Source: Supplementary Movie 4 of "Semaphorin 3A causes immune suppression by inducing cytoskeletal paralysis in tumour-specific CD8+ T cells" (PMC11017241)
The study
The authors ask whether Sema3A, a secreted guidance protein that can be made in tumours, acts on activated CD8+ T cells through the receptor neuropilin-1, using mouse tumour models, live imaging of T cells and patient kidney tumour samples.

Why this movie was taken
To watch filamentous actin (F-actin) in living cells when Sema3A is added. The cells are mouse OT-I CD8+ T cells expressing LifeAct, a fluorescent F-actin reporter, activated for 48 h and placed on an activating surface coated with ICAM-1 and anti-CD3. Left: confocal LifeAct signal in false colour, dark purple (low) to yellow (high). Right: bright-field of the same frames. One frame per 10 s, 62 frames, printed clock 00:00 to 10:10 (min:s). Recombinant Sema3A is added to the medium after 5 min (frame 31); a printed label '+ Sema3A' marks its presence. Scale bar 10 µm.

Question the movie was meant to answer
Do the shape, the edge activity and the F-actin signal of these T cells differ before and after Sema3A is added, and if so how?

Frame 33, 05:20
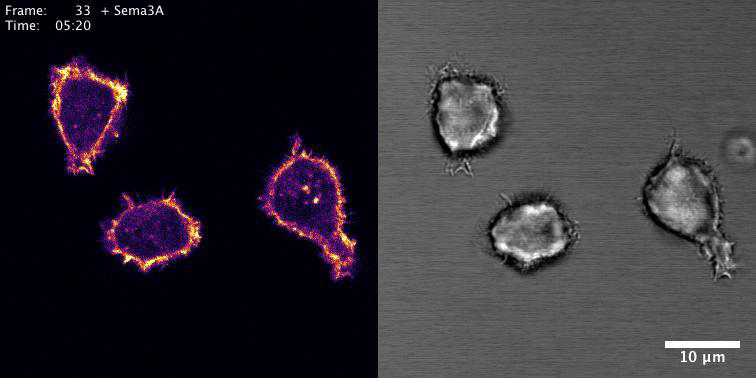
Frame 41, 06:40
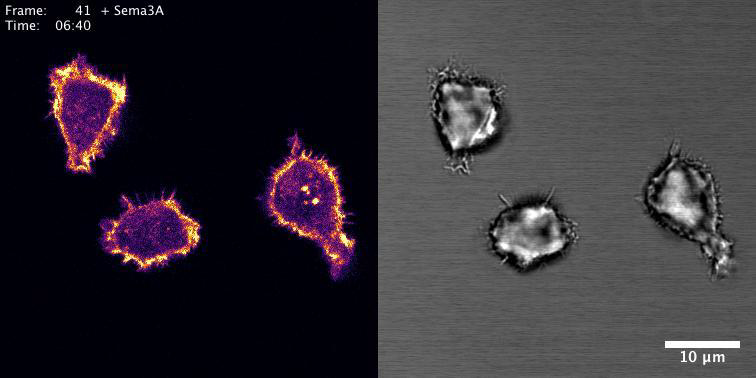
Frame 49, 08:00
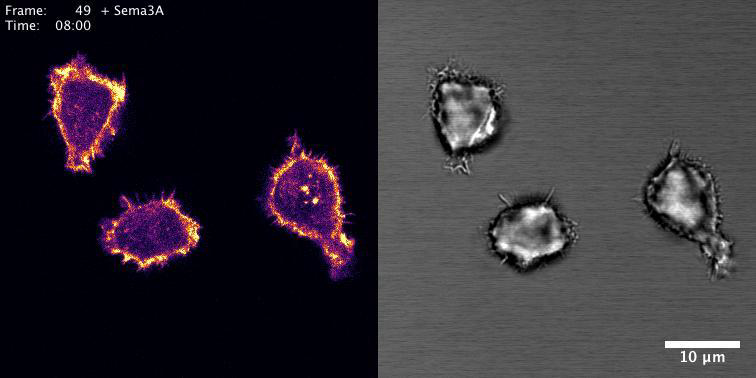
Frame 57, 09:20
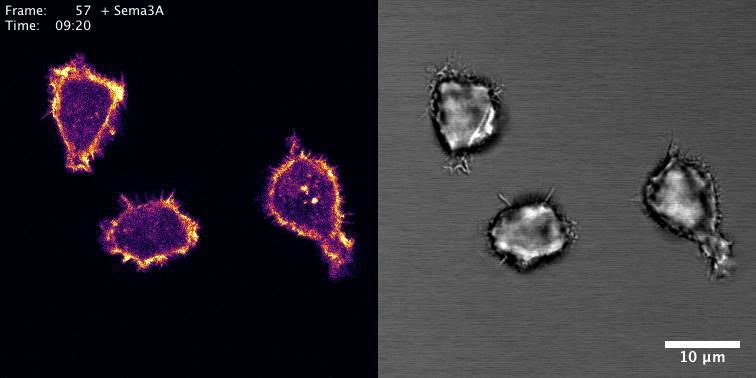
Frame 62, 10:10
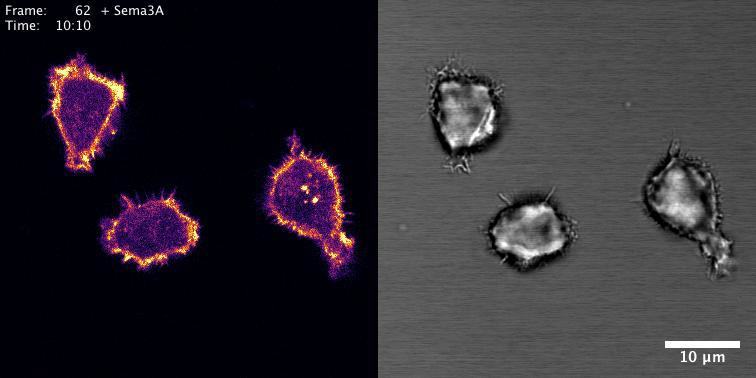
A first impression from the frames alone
Whole-cell standstill, not only loss of protrusion, within about 30 s of addition. Seen: from about frame 34 outlines, individual spikes, the third cell's forked foot, the largest cell's main actin spots and the bright-field interiors keep nearly the same pattern to the end, whereas earlier frames changed every 10 s. Known: plexin-RhoA-myosin signalling can contract a cortex, and losing Rac-driven protrusion stops lamellipodia. Neither alone readily stops organelles. Inference: the cytoplasm may have stiffened, or energy supply, actin turnover or transport may be blocked together. Fixation-like damage or a reagent effect must be excluded. Companion-movie recovery with blebbistatin argues against irreversible arrest, but in a different cell.

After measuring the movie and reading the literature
T cells freeze seconds after Sema3A is added
In one movie, 3 of 3 T cells shrink slightly, change optically and become almost motionless within 20-30 s of the visible change after Sema3A addition; the paper already reports the actin freeze, and the movie cannot show whether organelles stop or why.

The cause cannot be settled here: vehicle or mutant addition in this mode, osmolarity, volume, viability and organelle labels are all missing. What is seen is solid but narrow: 3 of 3 cells, one field, one addition.

Before Sema3A these T cells change outline, spikes and interior every ten seconds. The label appears at frame 31, cells look normal until 32, and between 32 and 34 all three switch together to a crumpled form and stay there. Edge displacement over four minutes falls from 1.15 to 0.13 um. Interior bright-field patches fall from 0.17-0.23 to about 0.02 um per ten seconds in each cell. Frames are not copies; noise and drift continue. Slow creep remains, so 'almost motionless' is the fair phrase.

I first thought the interior stopped because the moving edge no longer carried it. A further test went against this: before addition, interior motion barely followed edge motion (r=0.14), persisted when edges were quiet, and survived removal of uniform deformation. Interior stillness is thus not simply explained by edge arrest. It still does not prove organelle arrest, because granules visible earlier are no longer identifiable; lens-like patches replace them, and earlier patch matches were weaker.

The switch brings a 5-11% smaller footprint, 2.5-3-fold bright-field contrast and brighter LifeAct. Water loss, strong contraction, fixation-like damage or a focus shift could contribute. Against a pure reagent effect, mutant Sema3A was inactive in Fig. 5e,g and blebbistatin rescued or protected cells in Fig. 5h,i; the movie 6 cell stays active. Methods give no final buffer, added volume or osmolarity, and NRP1-deficient T cells were not tested.

The standstill repeats in 0 of 1 testable movie. The movie 5 cell loses contact over about 150 s while its contact texture keeps changing, so its recovery says little about this field. Fig. 5e includes cells still moving after Sema3A.

The paper states that F-actin became 'non-dynamic and immobile', cites this movie, and Fig. 5d shows straight stripes at the edge and at an interior actin spot. Supplementary Fig. 5 adds no Sema3A time course. Left over are the bright-field interior and the optical change. Osmotic compression is known to take fluidity from living cytoplasm, so an ordinary candidate exists. The finding is real and mostly already reported; a distinct interior arrest remains possible, unproven and probably not specific to semaphorin (inference).

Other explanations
1. Water loss or formulation effect crowding the cytoplasm, alone or added to the receptor effect (about 0.3). FOR: smaller footprint, contrast, brighter LifeAct, crumpled outline, speed, interior stopping beyond what edge arrest predicts. AGAINST: mutant protein without effect in Fig. 5e,g; movie 6 cell active after Sema3A; blebbistatin respreads movie 5. Footprint falls only 5-11% and volume was not measured. The live-imaging and protein-production Methods give 5 uM in one sentence and 1-5 uM in another, say drugs were resuspended in T cell medium, and give no final protein buffer, added volume or osmolarity.
2. Fixation-like damage or death (about 0.15). FOR: stillness down to spikes, optical change, no recovery in this field, no viability dye. AGAINST: recovery in movie 5 (another cell); F-actin kept to 30 min by flow cytometry (Fig. 5a); slow creep.
3. Focus shift or disturbance by addition (contributor to the optical change only). FOR: the floating particle is swept away and debris passes at frames 33-36. AGAINST: spikes and rim remain sharp; stillness lasts 28 frames. It could also hide granules. About 0.05 as the whole explanation of interior stillness.
4. Sema3A signalling that stiffens cytoplasm or jointly blocks energy, actin turnover and transport (about 0.1): not excluded, no direct support.
5. Duplicate frames: rejected.

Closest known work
PMC11017241 (source; opened): same field; already reports and plots immobile F-actin, including an interior spot. Left over: bright-field interior stillness, the optical change, and interior motion before addition that hardly depended on edge motion.
PMC5680342 (opened by keyword passages): osmotic compression removes fluidity from living cytoplasm and probe fluctuations respond at once; same kind of interior slowing, no T cells or semaphorin.
PMC6659631 (opened by keyword passages): Sema-3A through Nrp-1 inhibits human CTL migration and killing; no live intracellular motion.
PMC4113369 and PMC12262303 (search results only): SEMA3F and thymocyte cytoskeleton; condensate dynamics in hyperosmotically compressed cells.
No result in eight searches described semaphorin-induced arrest of organelles or cytoplasm (open titles and abstracts only).

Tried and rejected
Passive-interior explanation tested and weakened. Duplicate still rejected. Drift: small, shared by both channels. Low contrast as the source of earlier apparent motion: noise-matched frozen frames give 0.023 um. After addition the small residual interior and edge values do correlate (r 0.77-0.90), probably common stage or focus jitter (inference). Raw frame differences: dominated by pixel noise. Fine-scale correlation as an organelle test: rejected because granules vanish from view. Nearest-neighbour spot linking before addition: too dense for true tracks. Absolute LifeAct intensity: colour-map residual 16.6, direction only. Movie 5 dark-core edge speeds up to 27 um/min: mask jumps, discarded; first edge-speed run returned nan, repeated in a check. Movie 3 not opened (pre-treated 30 min).

